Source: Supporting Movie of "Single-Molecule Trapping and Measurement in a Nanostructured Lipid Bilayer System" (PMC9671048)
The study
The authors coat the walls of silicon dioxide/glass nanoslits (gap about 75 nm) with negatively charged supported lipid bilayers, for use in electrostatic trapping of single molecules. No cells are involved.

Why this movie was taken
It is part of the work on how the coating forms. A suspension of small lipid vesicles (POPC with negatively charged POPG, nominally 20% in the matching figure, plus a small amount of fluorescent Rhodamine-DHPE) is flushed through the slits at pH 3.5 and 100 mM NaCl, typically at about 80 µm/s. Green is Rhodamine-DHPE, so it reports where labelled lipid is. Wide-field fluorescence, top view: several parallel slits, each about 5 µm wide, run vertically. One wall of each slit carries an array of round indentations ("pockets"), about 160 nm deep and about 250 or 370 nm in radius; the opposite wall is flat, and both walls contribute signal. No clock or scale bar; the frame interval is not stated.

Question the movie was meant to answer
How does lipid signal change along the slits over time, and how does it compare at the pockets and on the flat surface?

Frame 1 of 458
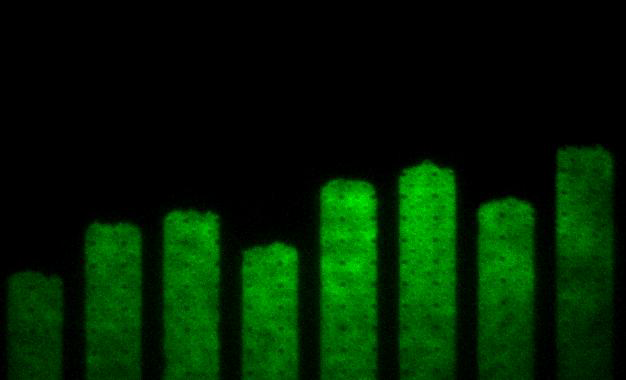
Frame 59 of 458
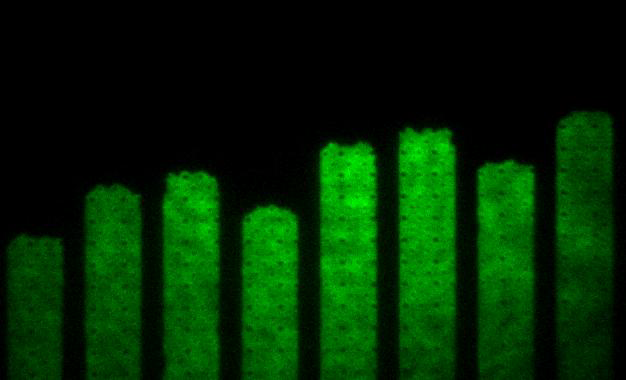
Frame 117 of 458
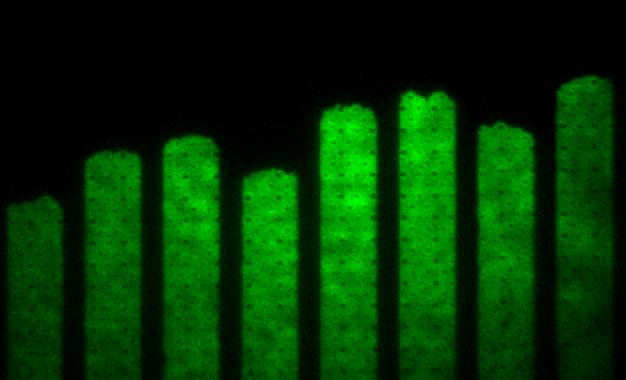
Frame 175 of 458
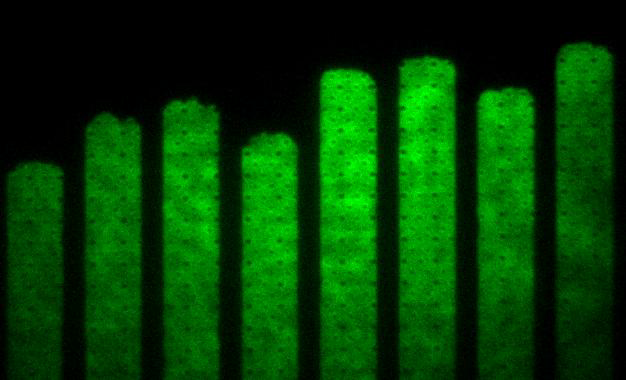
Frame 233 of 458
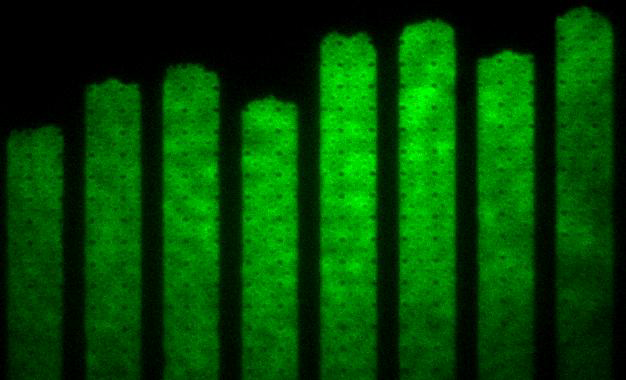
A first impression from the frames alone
Pockets are dim at once and stay dim, with a deficit matching neither simply lined nor wholly bare pockets. Seen: pockets have a lower Rhodamine-DHPE signal than the flat surface from the moment the front passes (about 30% at the centres of the wider ones in the earlier measurement), with no filling over hundreds of frames. Bare notches at the edge fill in some 20 frames. Established: more membrane area should brighten a lined pocket, and a bilayer bridging the mouth should look about as bright as the flat. Inference: either the lipid arrangement inside is fixed during passage (for example floor or side wall left bare), or it is lined and the different wall separation changes excitation and collection. The constancy from first appearance suits an optical or geometrical cause somewhat better than slow incomplete filling.

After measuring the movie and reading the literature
Spreading membrane leaves wall pits lastingly dim
When a lipid membrane spreads along tiny slits, the pits in one wall look dim within about a minute of its edge passing and do not visibly fill for the rest of a 19-minute film, which fits the authors' own explanation that the membrane goes around the pits, although what coats the inside of a pit was not seen.

What is not settled comes first. No calibration of pit optics exists in this file, there is no second movie, and a bare pit of nominal size does not reproduce the spot shape. The coating inside a pit was never seen directly.

What is seen: as the membrane edge creeps along eight slits of one device, pits in one wall become dim dots and stay dim. All 123 large pits that could be followed were below 95% of their surround early and late, and none rose by more than 0.1 after haze correction. Among 405 detected small pits, 392 were dim early and 403 late, and none rose by more than 0.1. Detection itself needed a dark spot, so I also measured predicted sites: 113 of 113 large, but 371 of 414 small, are dim, and 14 small sites are not dim at all. The claim is therefore firm for large pits and general, not universal, for small ones.

"At once" holds to 37-50 s: by then 70 of 70 large and 228 of 246 small pits are dim, against 12 of 149 flat sites. Pits approach their own plateau more slowly than flat surface, 27.5 and 20 frames against 16, and large pits drift up by 0.008 later. Most of the raw rise is haze.

The reader thought the deficit matched neither lined nor bare pits. In depth it can match bare: one of two walls missing, blurred by 235 nm, predicts 0.67-0.685 and 0.81-0.825; the data give 0.66 and 0.84. This match weakens if true blur is smaller. In footprint it does not match: spots are too narrow and lack about half the expected missing light. A smaller bare hole fits best, lining of the side wall next, a bare nominal disc worst. Anisotropy of the spots is unexplained.

An optical explanation is less favoured than the reader suggested, because the paper shows similar pits bright at some high-salt conditions and invisible at pH 9. It is not excluded; interference above silicon was not modelled.

The source paper already reports the drop, plots its plateau, shows it at 18 minutes, and attributes it to the membrane circumventing the pits. Its stated 120 nm blur would predict about 0.50 and 0.56, so that argument needs a wider blur or partial lipid coverage. The remaining news is quantitative detail. A focus series, soluble-dye calibration and rotated excitation polarisation would separate the options.

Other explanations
1. Lined pocket dim only for optical reasons, about 12%. For: silicon mirror beneath silica (Fig. 1b), so interference is possible; oxide thickness not found, no wave-optics model was run; stable state. Against: Fig. 2b,c, and a uniform loss over the nominal disc gives the same too-wide spot (freeing its depth leaves rms 0.024-0.029).
2. Bilayer capping the mouth plus optical loss, about 5%. Against: pH 9 pockets disappear. Untested here.
3. Slow incomplete filling, about 3%. Against: 0 of 528 detected pockets rise by more than 0.1 after the first 20 frames. For: slower early rise and +0.008 late drift in large pockets.
4. Detection, compression or display artefact, under 3%. Against: lattice agrees with AFM layout; predicted large sites are dim in 113 of 113. For: none, though small undetected sites are weak.
Sub-case of the best explanation: lipid bends onto the side wall. For: isotropic lining of 96-115 nm gives rms 0.0080-0.0120 versus 0.024-0.032 for a bare nominal disc. Against: a smaller bare disc (fitted radii about 221-251 nm large, 123-140 nm small) fits best, 0.0066. Spot anisotropy is unexplained in all: astigmatism, polarised excitation or video processing.

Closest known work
Nearest: PMC9671048 (opened, the source): same observation, same main explanation. Left over from this work: counts, size-separated ratios, haze-corrected stability and the narrow spot shape; no new mechanism is shown. PMC6369594 (opened, passages): smaller silica-coated plasmonic nanowells described as conformally lined, the opposite outcome; no moving front. PMC11869362 (opened, passages): bilayer front on convex silica nanowires, cites favoured formation in concave regions; different geometry. The paper's ref 20 (features 3-4 times smaller, coating dependent on pH) was known only through the source text, not opened.

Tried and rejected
Early fit without haze or flat-field correction gave too little missing light; replaced by matched simulation. A check mislabelled dark-gap peaks as large pockets (561 labels), outside the analysed interior, and one lining run crashed. Classifying size by final ratio was circular; redone from early ratio. Detection on darkness was biased; checked at predicted sites, which narrowed the claim for small pockets. Pixel size uncertain, 90 or 102 nm; both run. Figure pixels not available to scripts. All ten searches were used; none gave a closer case.

